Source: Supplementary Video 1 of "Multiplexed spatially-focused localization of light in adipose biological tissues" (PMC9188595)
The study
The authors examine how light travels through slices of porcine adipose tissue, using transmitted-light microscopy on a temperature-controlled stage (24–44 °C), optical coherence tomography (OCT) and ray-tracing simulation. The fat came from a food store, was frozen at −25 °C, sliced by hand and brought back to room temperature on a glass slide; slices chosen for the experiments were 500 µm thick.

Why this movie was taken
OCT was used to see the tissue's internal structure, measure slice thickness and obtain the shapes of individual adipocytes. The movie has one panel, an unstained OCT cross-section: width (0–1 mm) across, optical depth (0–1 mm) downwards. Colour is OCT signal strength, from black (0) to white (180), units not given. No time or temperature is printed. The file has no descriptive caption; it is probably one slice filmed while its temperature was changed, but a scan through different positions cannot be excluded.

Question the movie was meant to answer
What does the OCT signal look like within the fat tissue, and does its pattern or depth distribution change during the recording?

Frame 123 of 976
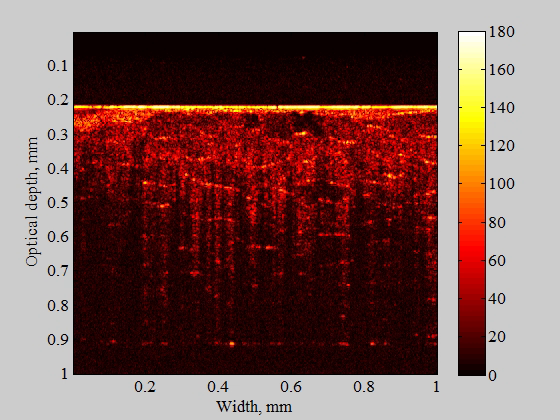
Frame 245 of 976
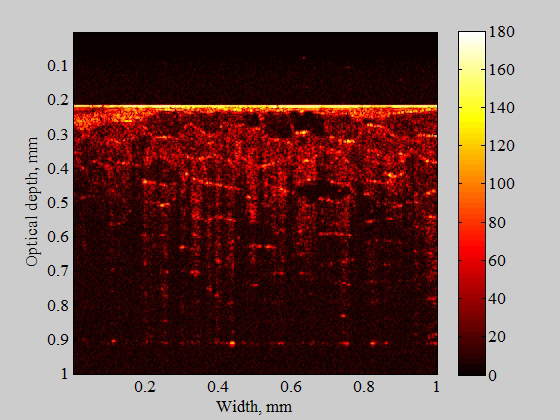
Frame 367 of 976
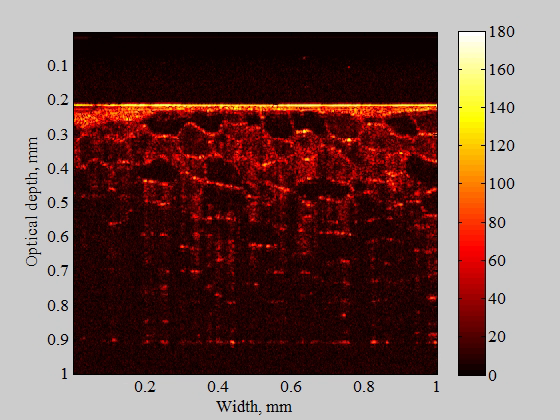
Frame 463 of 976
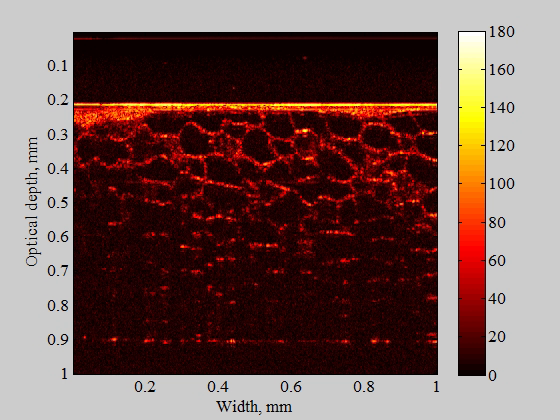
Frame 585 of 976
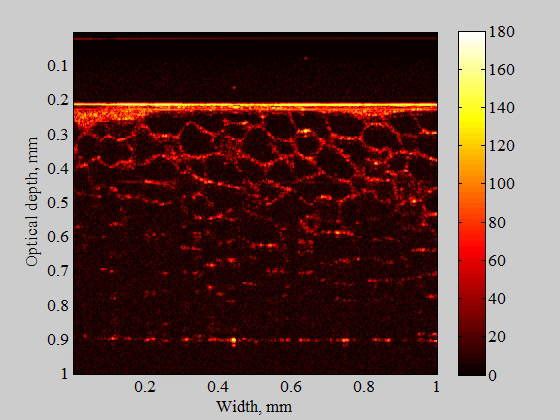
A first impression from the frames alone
A cleared cell interrupts the vertical stripes, which reappear in the cell below: still-grainy fat may act as a screen for beams shaped overhead. Seen: at first a comb of narrow vertical bright and dark stripes, about 0.03 mm apart and so finer than one large adipocyte, runs down from about 0.36 mm depth. Around frames 334-390 the cell under the sloping border has lost most of its grain and stripes, yet stripes at similar widths remain below the next border; they are gone or almost gone by about frame 418. Inference: if the stripes were only a delayed multiple-scattering tail, the cleared cell should be filled as well. The gap suggests much of the deep striped signal is local backscatter from fat that is still grainy, lit by a light pattern formed above. This bears directly on the study's subject and modifies the earlier reading that deep streaks faded mainly because multiple scattering overhead fell.

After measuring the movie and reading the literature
Light stripes skip melted fat cells, reappear below
In one warmed slice of pig fat, vertical light stripes vanished inside cleared cells but stayed at similar positions in still-cloudy fat beneath 3 of 5 of them, suggesting that much of the deep striped signal is a local echo; what shapes the stripes was not identified.

Two limits come first. Only one slice exists, and my test of what shapes the stripes did not support a cause: a beam model through the visible cell borders matched the slide pattern weakly with shallow borders (r 0.19-0.28) and with the opposite sign when deeper borders were added.

Solid fat in a cool adipocyte looks grainy in OCT; melted fat is nearly silent, leaving a dark cell with a bright outline. The supplement confirms one slice being warmed.

The reported cell behaves as described. Three stripes run through it and into the tissue beneath (r=0.89 between depths, frames 200-260). By 395-405, contrast in the cell has fallen from 15.1 to 0.3, while 7.8 of 15.7 remains below with the same pattern. The stripes last weakly to about 460, later than stated.

How general is it? With borders masked, 3 of 5 cleared cells kept 39-84% of stripe contrast beneath them at frames 335-350; in the other two (10% and 21%) the tissue below was clearing too. My earlier, stricter rule passed only 1 of 5, and the reported cell itself missed it at 37% against 40%. I therefore claim it for these three cells only.

Light delayed by scattering overhead should fill a cleared cell as well as the tissue below it. In these three it does not. The reported cell also cleared first, at frame 265, before the cells above it (313-377). The simplest account is a local echo from solid fat, scaled by how well the scanning beam travels down and back in that column. In a scanned instrument this is round-trip transmission, not a standing light field, so 'screen' needs that correction.

The slide gives a separate readout. Its spots share the stripe pattern across the full width (rank r about 0.6 to frame 481, 0.50 at 526-556), lost after about 600. By then overhead interiors were near the floor, so the pattern seems not to need visible grain. Against this, the tissue below did not brighten as the cell cleared, and its decline coincides with that of cells high above; a minor tail remains possible. Border shadow, refraction and out-of-plane cells are not separated.

The source describes darkening cells and stronger focusing, not this gap, in the text and Figs 1-4; Fig. S1 could not be displayed. PMC9852459 already reads bottom spots in heated fat as focused sub-beams. What is left as new is the cell-by-cell gap: a modest, technical result.

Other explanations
1) Delayed multiple-scattering tail as main source. For: B and the upper cells share a half-decline (377 against 359-377); in 2 of 5 stacks stripes faded in cell and below together. Against: in 3 of 5 the signal drops in the cleared cell and returns deeper, which a tail should not do. About 0.1 as main source; a minor share, especially early or near-forward, is not excluded.
2) Shadows/attenuation rather than refraction, from borders or out-of-plane grain. For: the refraction model failed to predict the pattern consistently; border load correlates weakly (r -0.14 to -0.23). Against: the slide pattern outlives visible grain; early overhead grain correlates positively (+0.21), not negatively. About 0.4 as modulator.
3) Fixed scan columns. Against: early and late deep profiles differ (r=0.19, p=0.09); slide match falls to about 0.05. For: weak match with air above the sample (r=0.23, p=0.009). About 0.03.
4) Display, drift or splicing: floor constant, no jump in the interval. About 0.02.
5) Marks on the slide: would not predict stripes in tissue and would not disappear as a match after 600. About 0.02.

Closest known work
Nearest, opened: PMC9852459, OCT at 930 nm of human and porcine fat during heating. Same: bright spots at the bottom of the sample are read as 'localized light sub-beams transmitted through the sample reflected on the bottom interface', brightening and moving with heat; lens columns are modelled. Left as new: still-solid fat acting as a screen within the tissue, the gap at a cleared cell (3 of 5 here), and the slide pattern outlasting overhead grain; none was found in the passages read (I did not view its figures). Other papers opened: PMC11895999, porcine fat darkens cell by cell in OCT on warming, no stripe analysis found; PMC5736729, OCT attenuation through the fat transition, laterally averaged; PMC10328402, multiple scattering contributes substantially to deep OCT signal, which weighs against a purely local reading in general. Abstract only: PMC7254351 (tails below vessels). Not available: Yanina 2018, J Biomed Opt 23:016003, cited in the supplement.

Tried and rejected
Strict automatic count: 1 of 5. Border-masked recount: 3 of 5. Hand boxes: 3 of 4 in a check ('mid' box had not cleared); of two further boxes rerun in a check, 'far R' had not cleared (cell mean 34.3->32.7) and 'U over A' lost stripes in both, so neither supports it. Beam-propagation through visible borders: inconsistent sign, not support (uniform-medium control gave zero modulation, so the code adds none). Border load overhead: r -0.14 to -0.23. Overhead grain shadow: r +0.21, wrong sign. B did not brighten when A cleared (19.7->17.4 while A 20.3->12.6), against A's grain as a strong absorber or simple screen loss. Noise sd/mean 0.35 leaves linear or log display undecided. The full OCT tail was not simulated.

